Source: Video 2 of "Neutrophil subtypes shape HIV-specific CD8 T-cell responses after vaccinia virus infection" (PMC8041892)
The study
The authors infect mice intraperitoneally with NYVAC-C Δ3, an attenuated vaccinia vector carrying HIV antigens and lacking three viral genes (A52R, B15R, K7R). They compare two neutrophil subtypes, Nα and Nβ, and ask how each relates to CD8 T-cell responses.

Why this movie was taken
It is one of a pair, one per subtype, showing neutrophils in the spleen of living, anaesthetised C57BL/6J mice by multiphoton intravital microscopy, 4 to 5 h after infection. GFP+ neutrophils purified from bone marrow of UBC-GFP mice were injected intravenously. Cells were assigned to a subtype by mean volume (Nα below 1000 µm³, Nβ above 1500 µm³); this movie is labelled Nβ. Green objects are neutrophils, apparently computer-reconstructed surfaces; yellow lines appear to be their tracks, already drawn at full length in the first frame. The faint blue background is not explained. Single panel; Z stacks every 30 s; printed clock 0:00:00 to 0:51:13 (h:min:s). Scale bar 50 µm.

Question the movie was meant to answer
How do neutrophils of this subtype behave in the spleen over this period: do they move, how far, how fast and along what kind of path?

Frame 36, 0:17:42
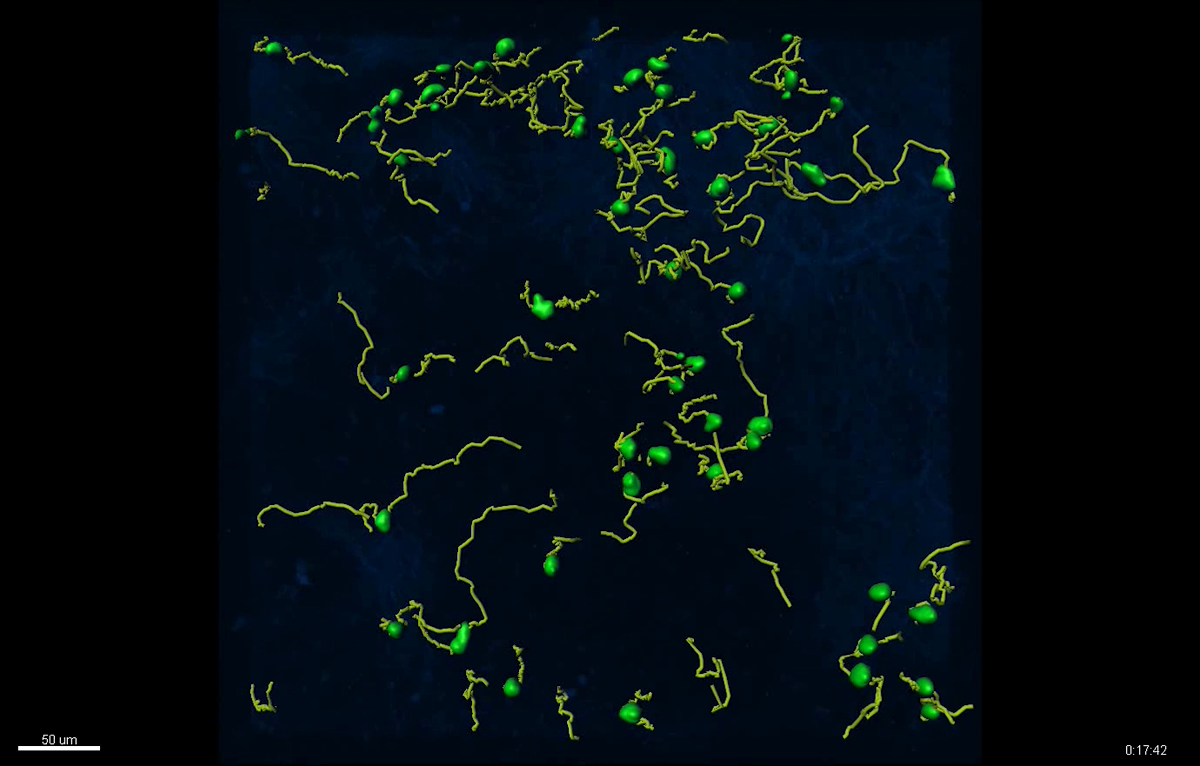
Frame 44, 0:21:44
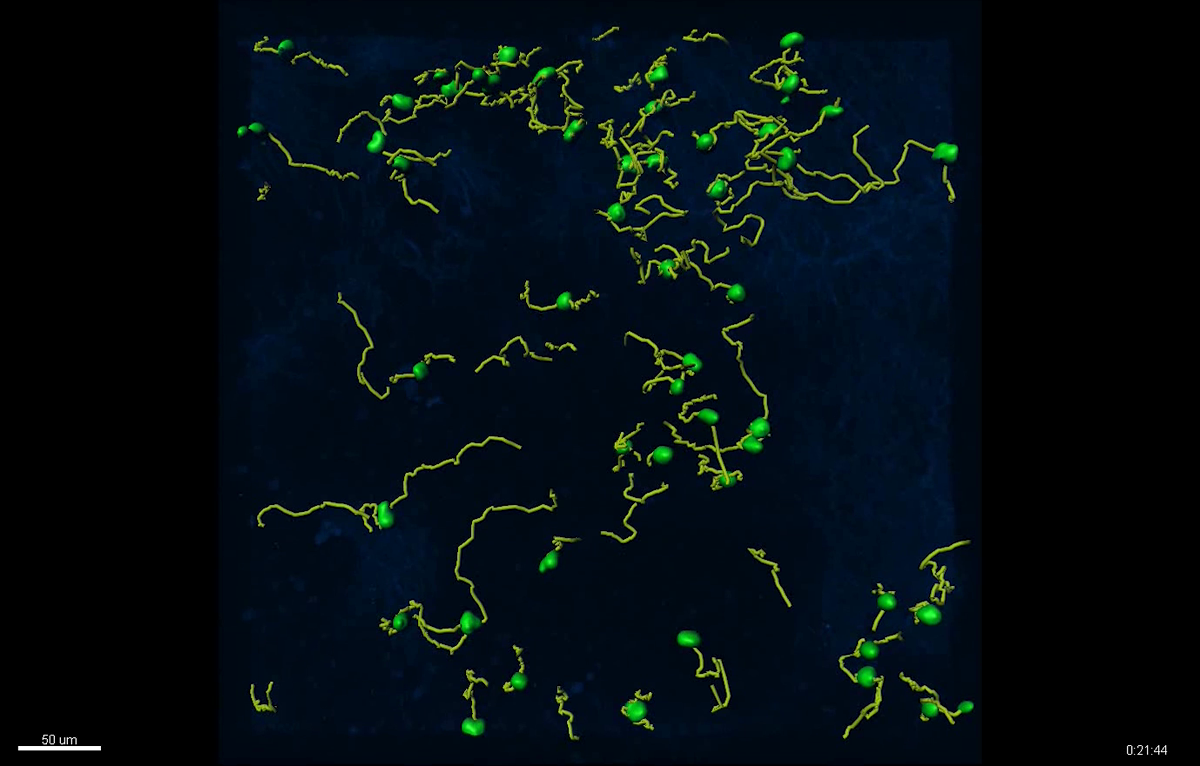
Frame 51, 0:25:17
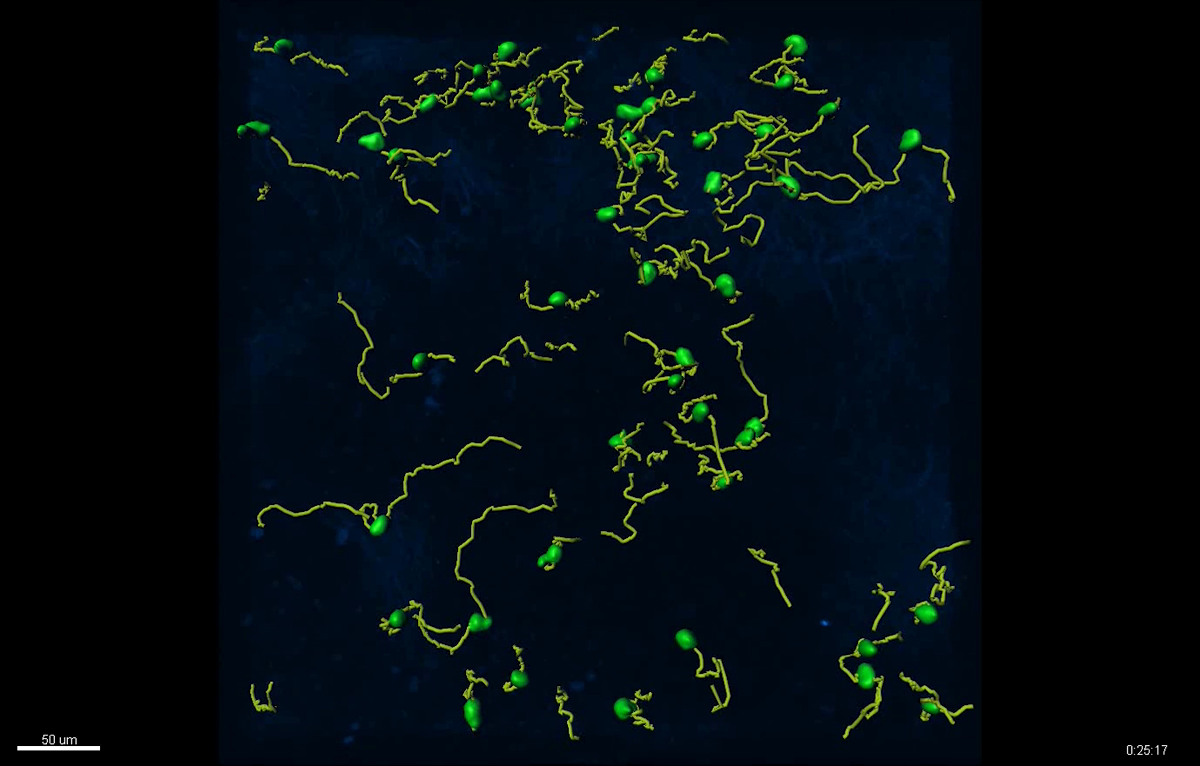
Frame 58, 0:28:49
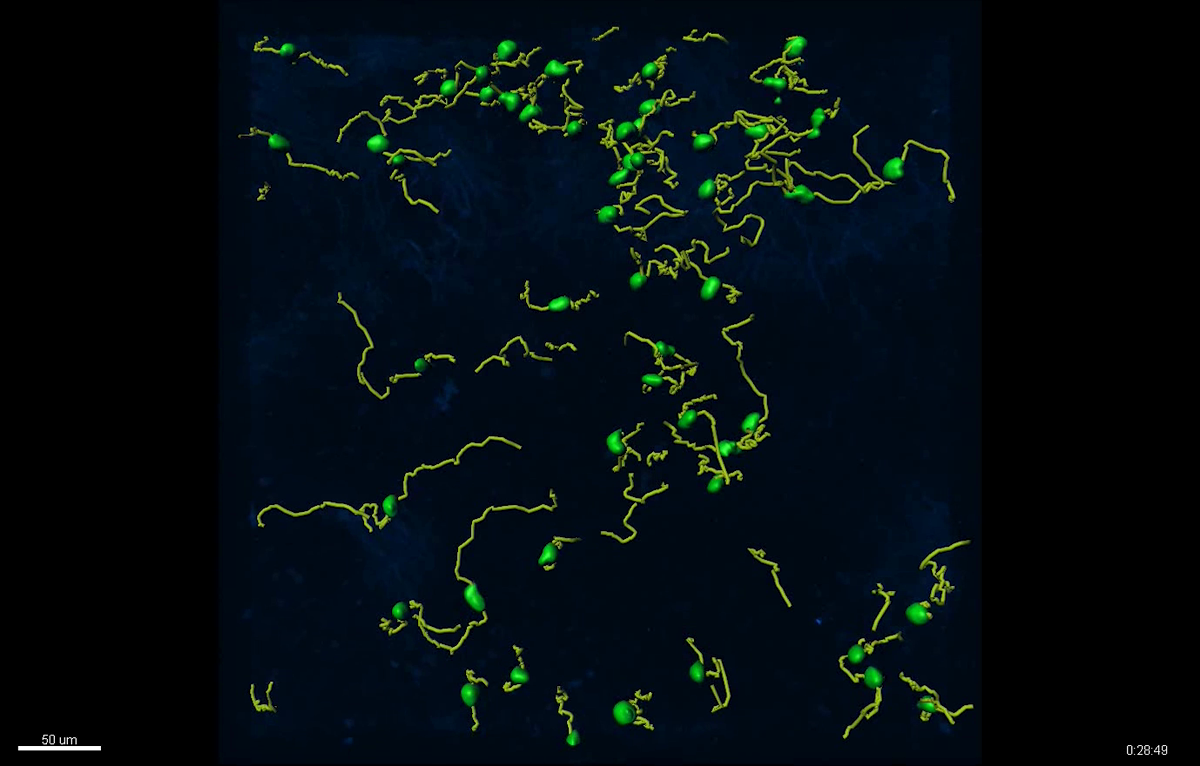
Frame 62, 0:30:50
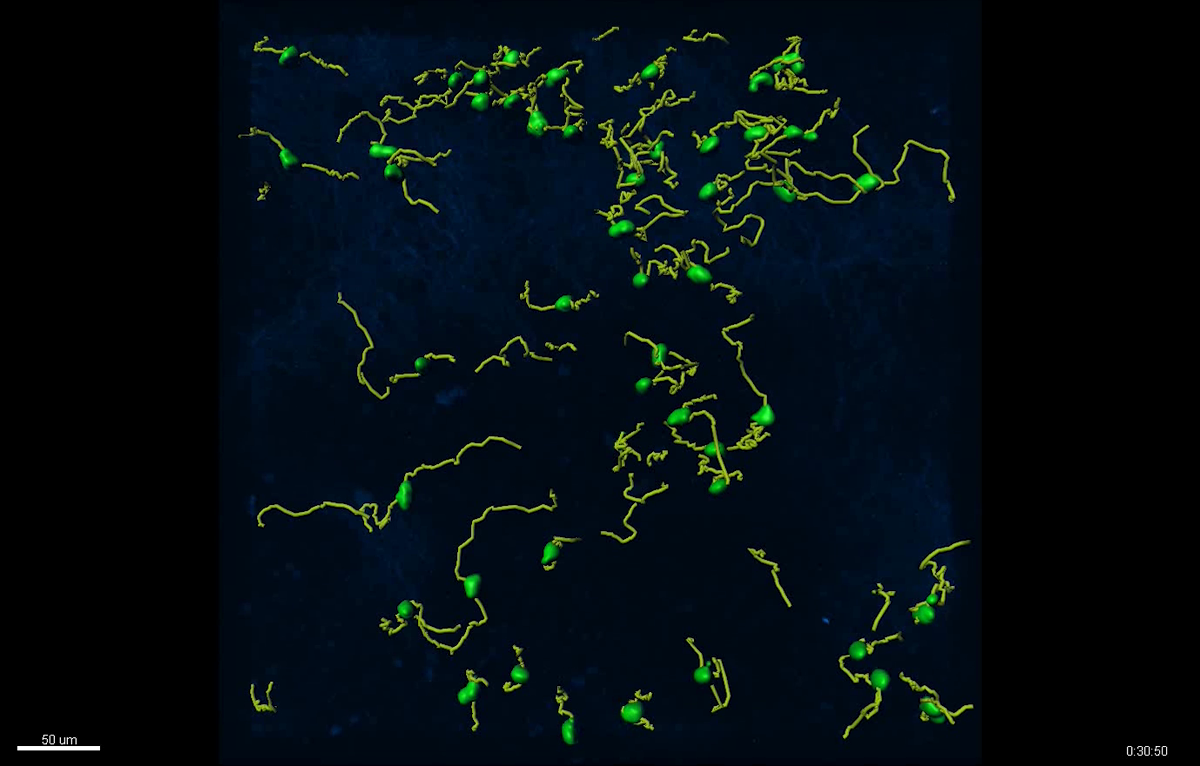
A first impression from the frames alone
Isolated Nβ cells in the left half nearly all end up displaced the same way, toward the middle of the field. Seen: the upper-left corner cell and the left-edge cell creep along nearly parallel, gently sloping tracks for over half an hour. By eye, each covers very roughly 40 to 65 µm, more than the roughly 17 µm of late drift given in the notes. The left-hand, far-left and lower-left crawlers and the mid-height cells also finish further toward the middle. The right-edge cell moves inward from the opposite side. This weakens the notes' 'no shared direction', which pooled all cells. Inference: a shallow, wide cue or a shared tissue grain could bias movement regionally. Tissue deformation, and the fact that cells entering at an edge must move inward, are serious alternatives. The bottom sprinter is a counterexample.

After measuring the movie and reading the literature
Half of the shared neutrophil shift is tissue
In one mouse-spleen recording, neutrophils on the left side nearly all end up further right, but a bit less than half of that is the tissue itself sliding sideways; the motile Nβ cells keep an uneven inward excess that this single field cannot assign to guidance or to a few wandering cells.

The first reader saw isolated Nβ neutrophils in the left half of a spleen field finish nearer the middle. That is in the pixels: from frame 36, 18 of 19 left pieces end further right, median 32 µm, and 14 of 15 without border pieces. On the right it is 36 of 59 and 2 µm.

Two tests that would settle the cause could not be run: drift at each cell's own depth, and a second field or mouse with visible background.

What is seen is that the tissue moves. Background texture slides right by 21-43 µm in the left-most block column and less on the right; the estimator recovers imposed shifts. Left Nβ steps follow it (r=0.94; best of 16 time-shifted controls 0.46; 0.85 without the bursts). In two bursts 13 of 13 and 8 of 8 left pieces go right. Tissue motion makes up 44-48% of the mean left shift. The paper supplies a control: Video 1 is the same recording, and its slower Nα cells shift right with the tissue (20 of 22), then show no excess once it is subtracted (9 of 22). That the glued organ is settling is inferred.

Slightly more than half remains, and it counts against a purely passive account. Over the whole movie, left Nβ keep a rightward residual in 19 of 24 (mean +15 µm, p=0.0016), right Nβ a small leftward one (36 of 61, mean -6 µm, p=0.014), Nα none. A truncated isotropic walk does not produce the left excess (p=0.0003). On the other side, the median left cell shows no steady offset beyond proportional tissue motion; long tracks run from -37 to +57 µm and there is no vertical counterpart; left quiet periods give 11 of 17, p=0.12, though right quiet periods give 25 of 42 leftward, p=0.012. Background and cells also fit unevenly in some regions, and drift scaled by 1.5 leaves 17 of 24. The regions were chosen after looking. I favour a few persistent crawlers plus underestimated drift; a shared cue is about one in four.

The paper pools tracks at a common origin (Fig. 3c) and mentions no drift correction in Methods, supplement or reporting summary passages read. Drift imitating directed migration is known (PMC4334969), as is non-rigid deformation (PMC6049032). Displacements of left cells in this field therefore include passive motion. Its effect on the published Nα-Nβ contrast was not tested; here the left Nβ-Nα difference in directional residual survives subtraction (p=0.0008).

Decisive test: 3D tracks corrected by second-harmonic motion at each cell's depth, in several mice.

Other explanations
1. Shared cue or tissue grain acting on Nβ. For: left residual 19 of 24, right residual leaning the other way (36 of 61 left), absent in Nα; truncated isotropic-walk simulation gives a mean of +0.9 µm against 15.3 observed (p=0.0003). Against: region chosen after looking; right median only -1.1 µm; no vertical inward motion; no constant offset in the median step; one field. About 25%.
2. Drift underestimated at Nβ depth. For: slope 1.55 for Nβ; other regions fit unevenly (Nα mid-left slope 1.62, mid-right 0.64; far-right Nα summed 57 px vs 24 px background); scaling drift by 1.5 leaves 17 of 24, median 7.5 µm. Against: synthetic gain about 1; left Nα slope 1.11-1.20. About 25% as a substantial part.
3. Edge entry or survivorship. For: both sides lean inward. Against: residual persists without edge pieces (12 of 15); simulation bias small. About 10%.
4. Tracking or rendering artefact: no duplicate frames; drawn tracks reproduced. Under 3%.
Rivals can combine; they need not sum to 100%.

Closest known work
Nearest: PMC4334969 (opened): uncontrolled drift in live tissue can inflate motility and make cells look globally directed; offers corrections. Same: the artefact. Differs: lymph-node T cells, one overall drift rather than left-right unequal motion.
PMC6049032 (opened): tracking database with spleen/vaccinia movies from the senior author's group; lists sample movement and non-rigid deformation as artefacts.
PMC10079262 (opened): celltrackR, drift correction and directionality tests; method.
PMC13721799 (opened): 3-photon spleen imaging of T cells, drift correction stated as required.
Search abstracts only: PMC7237890 (T cells guided along perivascular stroma in spleen); PMC3063765 (myelomonocytic swarming around infected splenic foci).
Left as new: only that this recording contains such motion, and the unexplained Nβ-only residual.

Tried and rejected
First Nα segmentation was fragmentary and was replaced. Scripts failed on an import and a syntax error. Matching to one fixed reference frame lost correlation on the left at long lags; chained short-lag matching was used instead and calibrated. Pure edge entry rejected by dropping edge pieces and simulation. Vertical inward motion looked for, not found. Fragment inflation tested by linking pieces: left counts unchanged, linking was greedy and conservative. Videos 3 and 4: raw coarse tracks only; in Video 3, 17 of 18 white Nα pieces in the right half go left, unresolved without background.

